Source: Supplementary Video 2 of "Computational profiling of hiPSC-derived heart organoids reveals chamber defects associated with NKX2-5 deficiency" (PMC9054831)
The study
The authors set up two three-dimensional differentiation protocols, one without retinoic acid (RA-, meant to give ventricular-lineage organoids) and one with it (RA+, meant to give atrial-lineage organoids). Both adjust WNT signalling in turn with CHIR99021 and then C59; RA+ organoids also get 1 µM retinoic acid from day 4 to day 7. Organoids are characterised by imaging, staining and single-cell RNA sequencing.

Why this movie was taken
It is part of the basic description of RA+ organoids at day 30 of differentiation. The cells are the unmutated WTC line carrying an ACTN2-eGFP reporter for cardiomyocytes, but the frames are greyscale and appear to be transmitted light, so the reporter is not seen. Single panel, with black bars at both sides. The methods give a 50 ms recording interval for such organoid movies; whether the file plays in real time is not stated, and many frames are duplicates. No clock or scale bar is visible.

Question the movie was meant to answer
Does the organoid show any movement of its own at this stage, and if so where and with what timing?

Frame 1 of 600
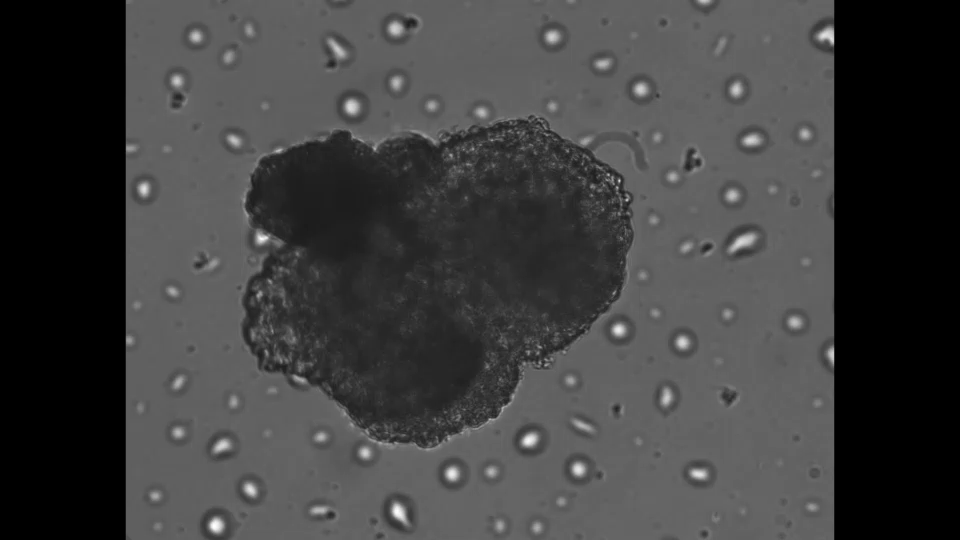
This is a human heart organoid at day 30, grown from stem cells pushed toward an atrial fate: WNT signalling was activated and then blocked to make cardiac mesoderm and its cardiomyocytes, with retinoic acid from day 4 to day 7 to favour atrial identity. The tissue has formed several fused lobes rather than one sphere. Three or four bulges are joined by clefts, and the densest lobe blocks nearly all the light, so it is probably the thickest or most compact, while the thinner, grainy margins let individual rounded surface cells show. Without the ACTN2 reporter, transmitted light cannot say which lobes hold cardiomyocytes and which hold other cell types.

In cardiomyocytes generally, a spontaneously depolarising cell fires, current spreads to its neighbours through gap junctions, calcium enters and is released from the sarcoplasmic reticulum, and sarcomeres shorten. Engineered tissue from retinoic-acid-treated cells beats faster, with shorter action potentials, than tissue made without it (PMC6294072). The movie asks whether this organoid drives itself, and whether its lobes move together, which would suggest electrical coupling, or only in part. The grain of the lower lobe beside the dense one is streaked along one direction, so the tissue was probably moving during this exposure and this outline is not a safe resting reference. The separate cells around it offer a check against drift.

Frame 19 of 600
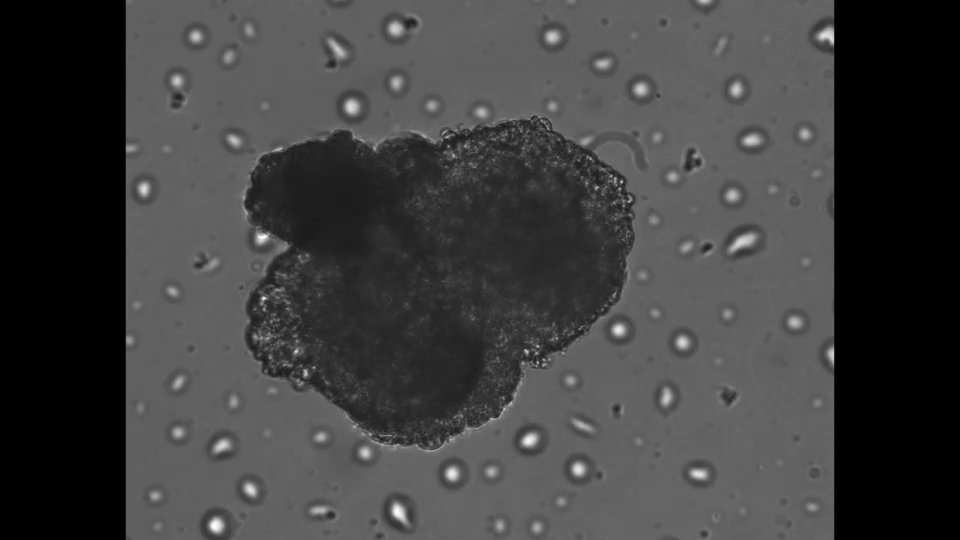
The organoid moves by itself, in a fast stroke that slows as it ends. The lower lobe beside the dense one slides down and inward by about 2% of the organoid's width, the cleft between them opens, and the dense lobe's edge shifts slightly up and outward. The far margin of the opposite, large lobe slides downward and only slightly outward, and the bottom edge lowers a little. The surrounding cells stay put, so this is not stage drift. About two thirds of the lower lobe's shift is done by frame 7 and nearly all by frame 13, after which it only creeps.

The streaked grain of the lower lobe in frame 1, sharp again by frame 7, shows that the stroke was already under way when the movie began. A stroke this abrupt fits cardiomyocytes releasing calcium almost together and shortening their sarcomeres, with the late creep coming from weakly coupled cells or viscous tissue. Recoil from an earlier contraction could also decelerate in this way, and without the return movement the direction of the beat is not settled. A passive lobe can also be dragged by a neighbour.

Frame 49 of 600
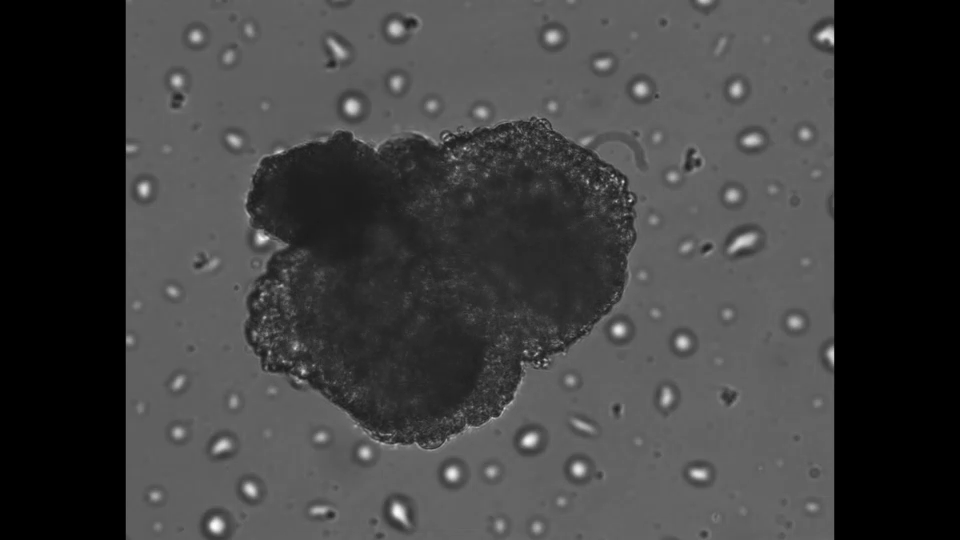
The organoid reaches its greatest deformation near frame 31 and then begins to relax, without a long hold between. From frame 19 the lower lobe creeps a little further down and inward, probably as the last cardiomyocytes shorten and passive tissue gives way. It starts back by about frame 37, and by frame 49 it has recovered more than 40% of its shift. The dense lobe's outer edge has come about halfway back inward, while the free cells stay put.

This return reverses the opening stroke but is slower: its largest single step is about half the largest step of the stroke, and the grain is not streaked. Heart muscle usually shortens faster than it relaxes, because calcium reuptake, cross-bridge detachment and elastic recoil take longer than calcium release. The opening stroke was therefore probably the contraction and this is the relaxation, although no calcium or voltage signal confirms it.

Several lobes turn back at about the same time, which fits electrical coupling, but passive pulling remains possible.

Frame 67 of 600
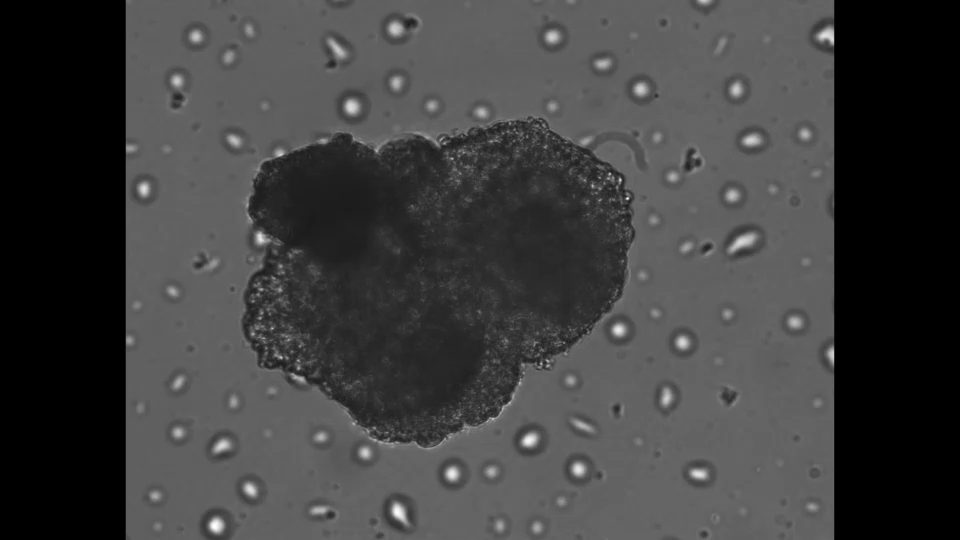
The organoid goes through most of its relaxation. The movement is steady from frame to frame, and by frame 67 the lower lobe has recovered nearly 90% of its shift, while the dense lobe's outer edge has come all the way back. The lower lobe's grainy margin rises and spreads outward, closing the cleft beside the dense lobe, and the far margin of the large lobe slides back upward as the free cells stay still.

This is what falling calcium, detaching cross-bridges and elastic recoil would probably produce. The dense lobe finishes before the lower and large lobes, so the lobes do not relax as one body. Regional differences in calcium removal could cause this, but so could a stiffer or less heavily loaded dense lobe.

A pale, grainy patch near the central junction also becomes sharper. Tissue there is probably thinning or moving in depth as tension falls.

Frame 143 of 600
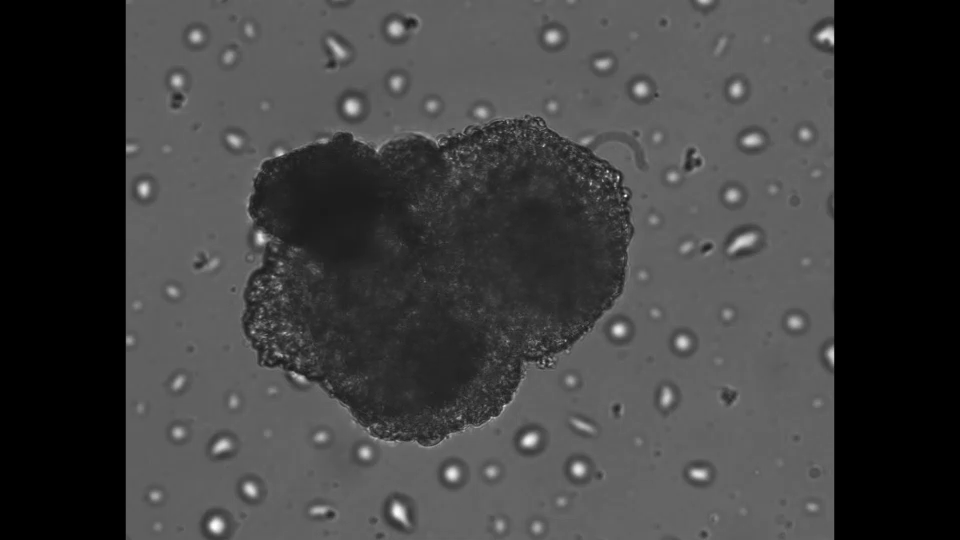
The organoid finishes relaxing and settles into rest. After frame 67 the lower lobe recovers its last tenth slowly, creeping until about frame 115, and the far margin of the large lobe slides back until about frame 130. The dense lobe's edge, already back, overshoots very slightly and then settles by about frame 100. The lobes hold nearly still through frame 143.

The slow tail probably reflects the last cross-bridges detaching and viscous tissue recoiling, and the small overshoot of the dense lobe fits elastic rebound or a neighbouring lobe still pulling on it. The quiet state is probably diastole, with calcium low while pacemaking cells drift back toward threshold. That the tissue stays so still, after a brief excursion, supports reading this shape as relaxed and the displaced one as contracted. Without a reliable time base, the length of the beat cannot be used to argue for or against atrial identity.

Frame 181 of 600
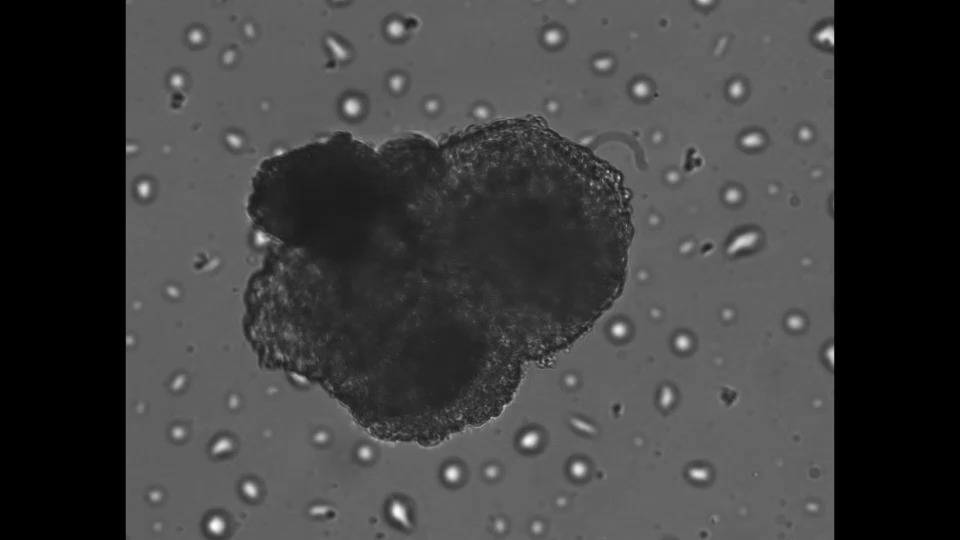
The organoid stays at rest until its second beat begins by frame 181. By then the grain of the lower lobe is streaked along its direction of travel and its lower margin has started to slip down. The dense lobe's outer edge eases outward, and the grain in the upper part of the large lobe is streaked too, while the free cells stay put. Each distinct image is held for six frames, so the lobes begin to move within a single recorded step. That suits electrical coupling, though passive pulling remains possible.

The stroke repeats the opening one in the same regions and direction, so a cell or group of cells in the organoid is probably firing spontaneously and exciting the rest. It has gone furthest in the small bud between the dense and large lobes, at roughly 40% of that bud's excursion, and only about a tenth in the lower lobe. The bud may be activated earlier, or may simply carry less tissue to move. One full cycle takes a little over 180 frames.

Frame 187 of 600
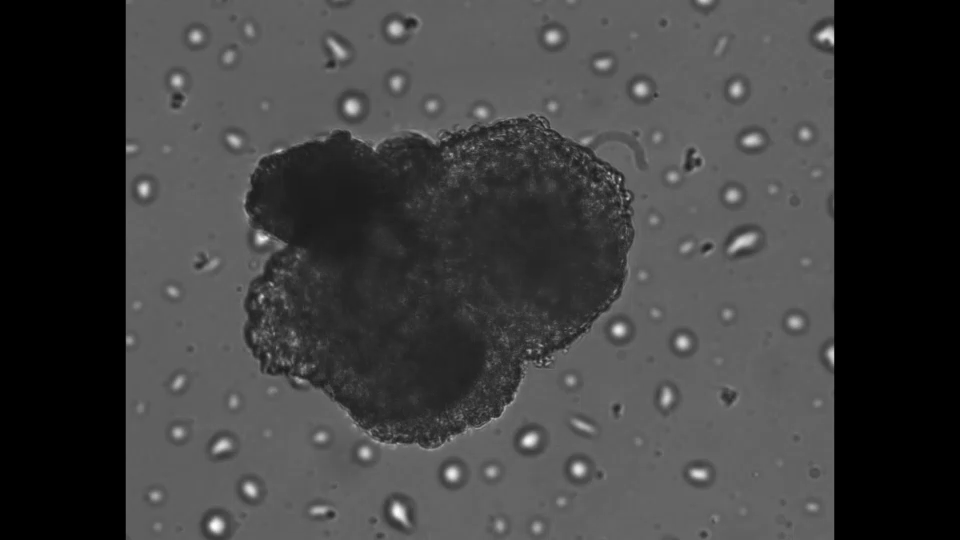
The organoid is in the middle of the fast stroke of its second beat. By frame 187 the small bud between the dense and large lobes has nearly finished its movement, and the dense lobe's edge has made more than half of its outward shift. The lower lobe is only about halfway and its grain is still partly streaked. Its margin sits further down, the cleft beside the dense lobe is opening and the bottom edge is a little lower. The same regions move as in the opening stroke, as expected if one pacemaker region drives coupled cardiomyocytes.

The lower lobe covers about 40% of its whole excursion in this one recorded step, which fits near-synchronous calcium release and sarcomere shortening. However, the dense lobe's edge, the bottom edge and the lower lobe's outer corner all move outward, so the organoid's outline grows by roughly 1% instead of shrinking. If this is contraction, cardiomyocytes probably shorten partly along the viewing axis or squeeze neighbouring lobes aside. The bud's early finish could mean early activation or only a lighter load.

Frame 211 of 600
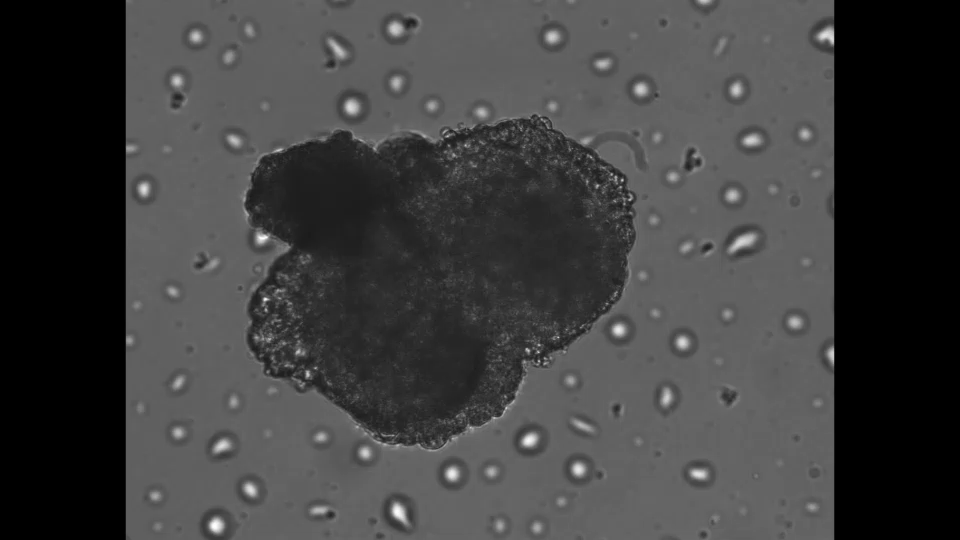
The organoid completes its second stroke and reaches its greatest deformation near frame 211. The lower lobe makes the second half of its excursion after frame 187: it reaches about 90% by frame 199 and then creeps, sliding further down and inward, for a total of roughly 3% of the organoid's width. The dense lobe's edge has almost stopped by frame 193. The far margin of the large lobe slides down and slightly outward.

The decelerating course probably reflects late-activated or weakly coupled cardiomyocytes still shortening, plus viscous give in the tissue they load. The maximum is then a balance between active tension and elastic resistance while calcium stays raised. The first beat also peaked about 30 frames after its stroke began, so the mechanical sequence repeats, which favours regular self-excitation. The lower lobe arrives last and moves most, so it may be the softest or the most heavily pulled part; this does not show that it generates the force. The slow return seen in the first beat has not begun.

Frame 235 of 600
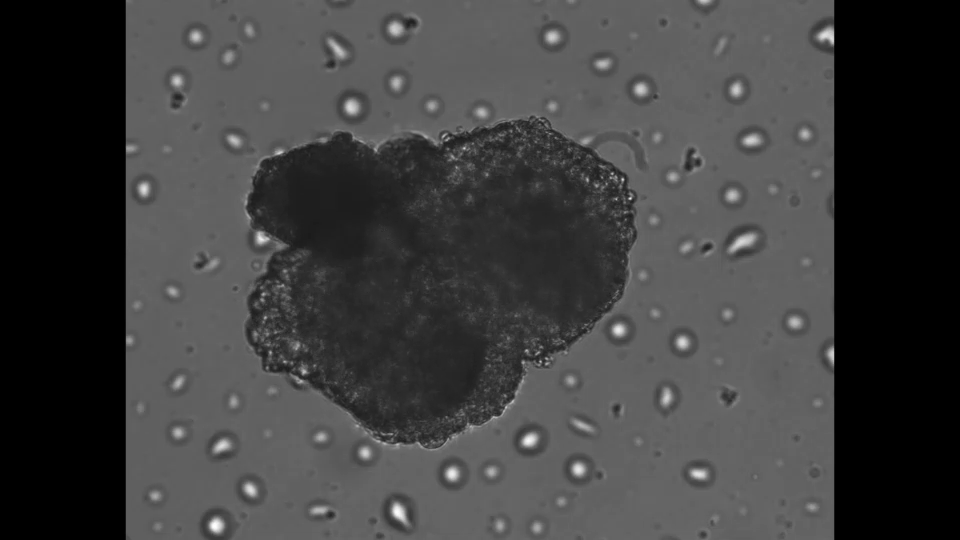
The organoid begins the slow return phase of its second beat soon after its peak. The lower lobe turns back by about frame 220, roughly 40 frames after the stroke began, and by frame 235 it has recovered about 40% of its shift. Its upper shoulder rises and spreads outward, narrowing the cleft beside the dense lobe, whose outer edge has come back inward by about half. The bottom edge and the large lobe lag, with only about a quarter of their movement undone. The free cells stay put.

The delay from stroke to return is close to that of the first beat, which suggests that the cardiomyocytes' electrical and calcium cycle sets it, rather than random passive settling. Calcium is probably being pumped back into the sarcoplasmic reticulum, cross-bridges are detaching and stretched tissue is recoiling. The lobes now separate in time more clearly than in the stroke, so calcium removal, load or stiffness probably differs between regions.

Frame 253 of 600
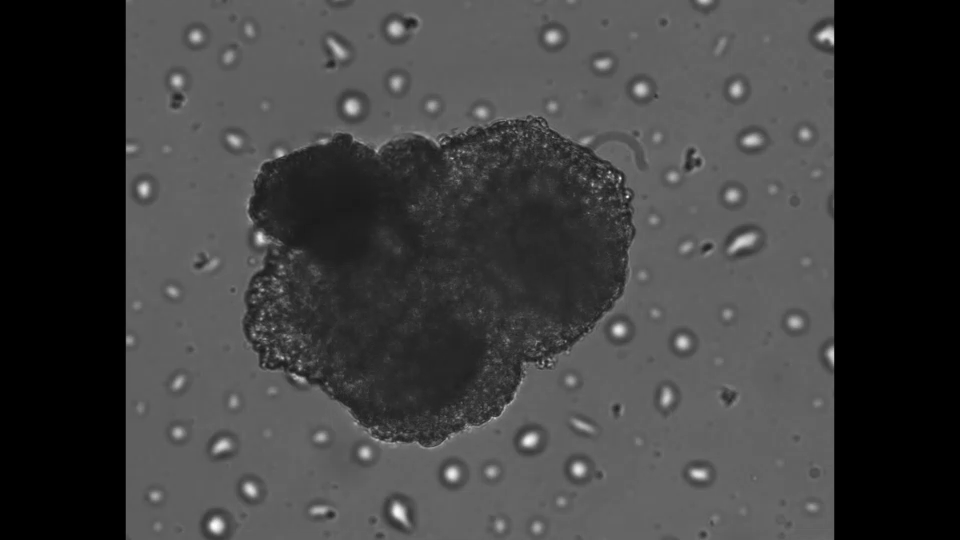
The organoid completes most of the return phase of its second beat. Between frames 235 and 253 the lower lobe's grainy margin lifts and spreads outward until about 80% of its shift is undone, and the far margin of the large lobe slides back upward. The dense lobe's edge comes all the way back inward and slightly overshoots, as it did in the first return. The free cells stay put.

The lower lobe's largest step in this return is less than half the largest step of the stroke. This asymmetry supports reading the stroke as contraction and the return as relaxation, since calcium reuptake, cross-bridge detachment and viscous recoil are usually slower than activation. Slow shortening is not excluded without a calcium signal.

The pale patch near the central junction regains its grain and the dark core of the large lobe looks more confined, so tissue probably also thins or shifts in depth. That fits movement along the viewing axis, which outline changes alone would underestimate.

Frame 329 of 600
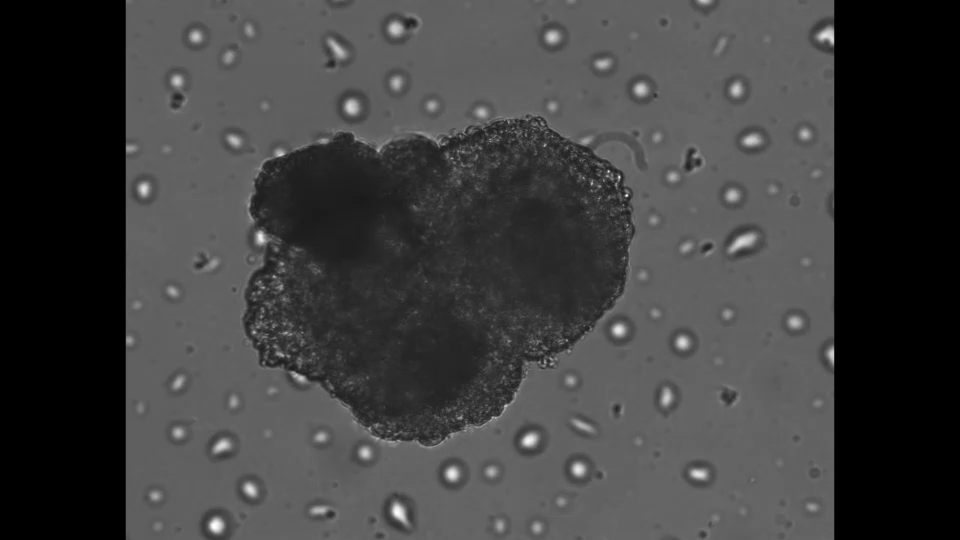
The organoid finishes relaxing from its second beat and settles into rest. After frame 253 the dense lobe's edge comes back from its small overshoot, while the lower lobe and the bottom edge creep through the last part of their return. Most of this is over by about frame 280 to 300, and the lobes then hold nearly still through frame 329. The remaining creep is probably the last cross-bridges detaching and viscous tissue recoiling.

The lower lobe's return takes some 60 to 80 frames, far longer than the stroke, and leads into a long quiet phase, as after the first beat. Both features support reading the stroke as contraction and the rest as diastole, when pacemaking cells probably depolarise slowly toward threshold. The whole organoid comes to rest about 0.3% of its width to one side of where it lay before the beat, while the free cells have not moved. It is therefore probably loosely attached and nudges itself along. If the rhythm is regular, the next stroke is due a little after frame 360.

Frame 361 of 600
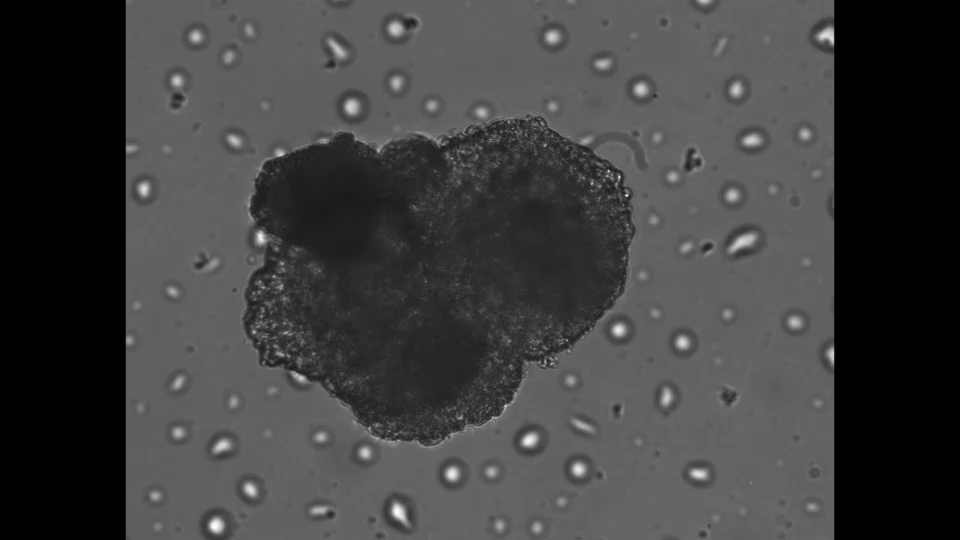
The organoid stays at rest through this interval, and no third stroke is clearly under way by frame 361. The dense lobe's outer edge, the cleft below it, the lower lobe's grainy margin and the bottom edge all keep their positions. The grain inside the lower lobe looks slightly softer in the last frame, but without a shift of any margin this could be compression and is not evidence of a beat.

The cardiomyocytes are therefore probably still in diastole, with calcium low while pacemaking cells drift toward threshold. The quiet phase since about frame 291 has lasted some 70 frames, close to the previous rest, so a missing stroke does not yet mean an irregular rhythm. The forecast near frame 360 was probably a little early: the first stroke was already under way at frame 1, so the full interval must be somewhat longer than the one measured. A stroke soon after this frame would support steady pacing; a much longer pause would suggest variable firing.

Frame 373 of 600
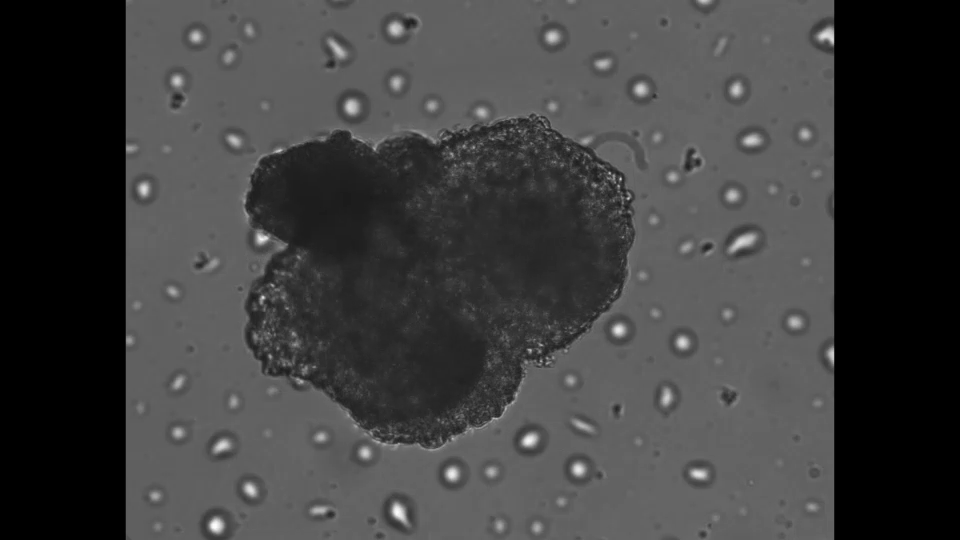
The organoid fires its third beat after an almost unchanged rest. The tissue is still quiet at frame 365, but by frame 367 the lower lobe's grain is streaked and the dense lobe's edge is already moving outward. By frame 373 the lower lobe has made about 60% of its excursion: its margin has slipped down, its upper shoulder has drawn inward and the cleft has opened. The small bud between the dense and large lobes has almost finished moving, as it had at the same stage of the second beat.

The second and third strokes pass their midpoints about 184 frames apart, and the first interval, judged from the posture at frame 1, is within a frame or two of that. This fits steady pacing, probably by one dominant pacemaker region. All lobes start within one recorded image, which is held for six frames, so the movie cannot measure conduction between them. The bud and the junction beside it run ahead of the lower lobe again, which may reflect earlier activation there or a lighter load.

Grain over the central junction also dims and softens. Shortening cardiomyocytes may thicken the tissue or shift it in depth.

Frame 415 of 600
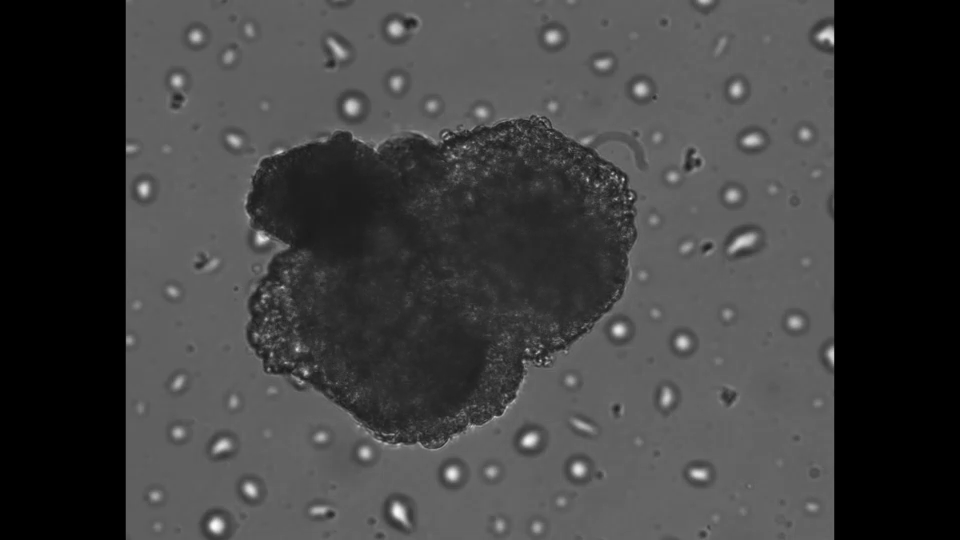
The organoid finishes its third stroke, peaks near frame 397 and is clearly relaxing by frame 415. From frame 373 to about frame 391 the lower lobe slides further down and inward, by about two fifths of its excursion, and the large lobe's far margin moves slightly down and outward. Active tension in the cardiomyocytes then probably balances the elastic tissue they load, but only briefly.

The lower lobe turns back at about frame 403 to 409, and by frame 415 its grain has lifted toward the cleft and about a third of its shift is undone. The dense lobe's edge is further along, having come back about halfway, and the large lobe lags.

The return starts about 40 frames after the stroke began for the third time. A delay this constant favours a contraction length set by each cell's action potential and calcium transient, with reuptake into the sarcoplasmic reticulum ending it. It does not by itself show which lobe generates force.

